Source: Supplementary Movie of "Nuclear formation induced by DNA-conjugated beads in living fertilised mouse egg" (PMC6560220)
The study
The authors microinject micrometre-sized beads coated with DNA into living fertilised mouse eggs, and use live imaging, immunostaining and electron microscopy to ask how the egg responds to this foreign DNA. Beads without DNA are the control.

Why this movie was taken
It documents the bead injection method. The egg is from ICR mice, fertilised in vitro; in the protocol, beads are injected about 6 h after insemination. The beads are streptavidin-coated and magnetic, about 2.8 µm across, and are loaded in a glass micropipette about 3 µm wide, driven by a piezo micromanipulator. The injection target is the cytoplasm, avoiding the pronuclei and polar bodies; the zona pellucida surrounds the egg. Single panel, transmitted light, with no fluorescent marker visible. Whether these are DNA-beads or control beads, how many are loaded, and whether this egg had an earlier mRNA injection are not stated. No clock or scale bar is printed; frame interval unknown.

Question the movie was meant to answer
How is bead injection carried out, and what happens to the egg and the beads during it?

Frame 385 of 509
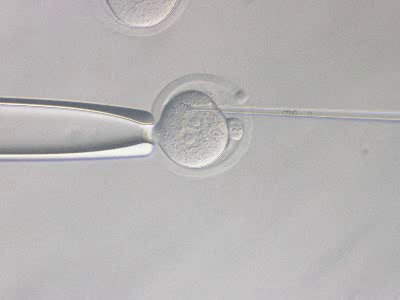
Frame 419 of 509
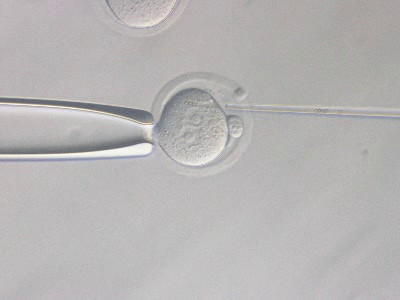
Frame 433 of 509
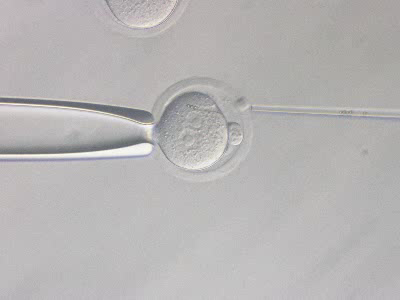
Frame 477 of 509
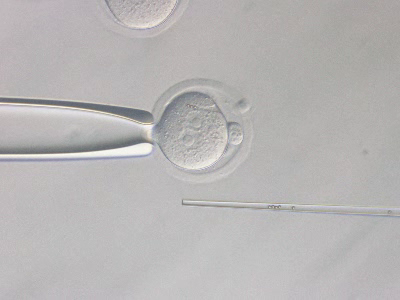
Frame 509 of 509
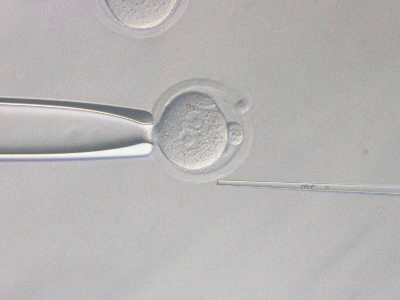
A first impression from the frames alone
A clear, tapering track joins the egg surface to the beads and does not close after the needle leaves. Seen: after the glass leaves, two edges about a shaft width apart at the surface converge toward the beads and keep their shape through the needle's exit from the zona and to the end, while the entry site stays flattened. Known: a simple puncture in viscous cytoplasm should be filled in, and a stretched egg surface tends to round up. Inference: this may be a collapsed plasma-membrane fold leading to the beads, or injected medium slow to mix. A fold matters for this study, because plasma membrane around a bead could be mistaken for assembled envelope, or could keep DNA from the cytoplasm.

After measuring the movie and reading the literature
Needle track lingers in egg after bead injection
In one filmed mouse egg, a tapering mark left by the injection needle stayed visible between the egg surface and the three injected beads until the clip ended; what fills it, and whether egg membrane lines it, was not tested.

What this track is cannot be decided here: there is no membrane label, dye, z-stack or later time point, and only one egg. What is seen is solid for that one egg. When the pipette backs out, a bright and a dark line run from the flattened entry site towards the three beads. A line-pair detector scores the track 22-23, the same place before injection 0.9, and the rest of the searched cytoplasm 1.5 on average with a maximum of 17. Contrast is steady from frame 431 to 509. The egg surface there goes from a 4 px bulge to almost flat and stays so.

Two details of the original claim need changing. The track is already visible between beads and glass from about frame 350, while the needle is retreating. And 'does not close' covers about 90 frames with no clock; persistence over a short clip in viscous cytoplasm is expected. That it is 'clear' was not shown by the texture test.

The favoured cause, at about 55%, is a plain needle path still holding injected medium or organelle-poor cytoplasm. The beads come in 3% PVP medium. Before injection both pronuclei (2 of 2) show the same bright-above, dark-below order as the track and the polar body the opposite, which fits lower refractive index. Against this, the same test is inconclusive at fixed positions in the last frames, and a derived relief map failed its bead control, so the optical argument is weak.

A membrane-lined fold is the main rival at about 30%. The surface was drawn in beside the shaft and its bright wedge persists. The surface band is unbroken across the mouth in three of three windows, so no open channel is seen, but a sealed or out-of-plane fold would look the same.

The worry that a fold could pass for nuclear envelope is weakened but not tested. Control beads lack an enclosing membrane in electron microscopy and lack pore signal (0/15), and 70-kDa dextran reaches them in 13 of 13. These are 2-cell embryos, long after the track was filmed. Later bright-field panels show no obvious track.

Figure 1C shows this same track unlabelled, and the passages and supplement text I read do not mention it. The injection papers opened concern membrane breakage and survival. This is probably an ordinary trace of injection, worth a membrane-label check minutes after injection with control beads.

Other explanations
1) Plasma-membrane invagination lining the track (about 30%). For: the surface is drawn in around the shaft from about frame 180, with a bright wedge that later forms the bright part of the mouth; lasting flattening; taper. Against: no open mouth in this focal plane, but a sealed or out-of-plane fold is not excluded. Low refractive index does not separate it from rival-free fluid, since the fold would hold fluid too.
2) Sheared cytoplasm, cytoskeleton or cortical scar (about 10%). Fits the flattening; no specific evidence.
3) Optical or out-of-plane surface crease (about 5%). Against: lies on the shaft path, leads to the beads, moves with the egg.
Consequence claimed by the reader, that such a fold passes for nuclear envelope: weakened, not tested. Control beads show no membrane in EM (2-cell embryos), no NPC (0/15), Lem2 (0/7) or BAF (0/8) signal, and 70-kDa dextran surrounds them closely, 13/13. All those NPC, EM and dextran data are from 2-cell embryos, so they say nothing about the first minutes.

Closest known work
Nearest: PMC6560220 (source, opened): same egg in Fig. 1C, track visible, unremarked. What is left as new is only naming the track and showing it stays stable over about 80-90 frames.
PMC1550249 (passages opened): human ICSI, oolemma breakage graded normal, fragile or difficult; same kind of event, no lasting track in passages read.
PMC8446388 (passage opened): piezo microinjection of mouse oocytes/embryos; blunt needles leave larger holes in fragile GV oocytes; zygotes moderate; no track.
PMC12401136 (passages opened): bovine piezo-ICSI, membrane damage by propidium iodide; no track in passages read.
PMC9659053 (passages opened): membrane rupture in piezo-ICSI; no track in passages read.
PMC2664963 (passages opened): DNA beads in mouse eggs; no track in passages read.
Established knowledge, not verified: an ICSI injection funnel can persist after withdrawal. Searches (11-13, 15-17, 23, 24, 29, 30) found no open paper on it.

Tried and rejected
Splice or duplicates: none found. Texture test of clearing: went against 'clear' or uninformative. Integrated relief map: failed bead control, dropped as evidence. Raw rim-sign test: works before injection, not at fixed positions in end frames. First surface outline failed and was replaced. Registration poor before frame 433 (correlation about 0.45-0.8), so persistence is measured from about 431. Track patch correlation with frames 436-442 falls to 0.83-0.86 (beads 0.86-0.90, cytoplasm 0.95-0.96): slight movement or shape change of the track is possible, though contrast does not fade. Bead centroid in egg frame: 193.2 to 191.8 px between frames 405 and 500, limited by that registration; my earlier statement that beads shift freely in cytoplasm is therefore withdrawn as evidence.

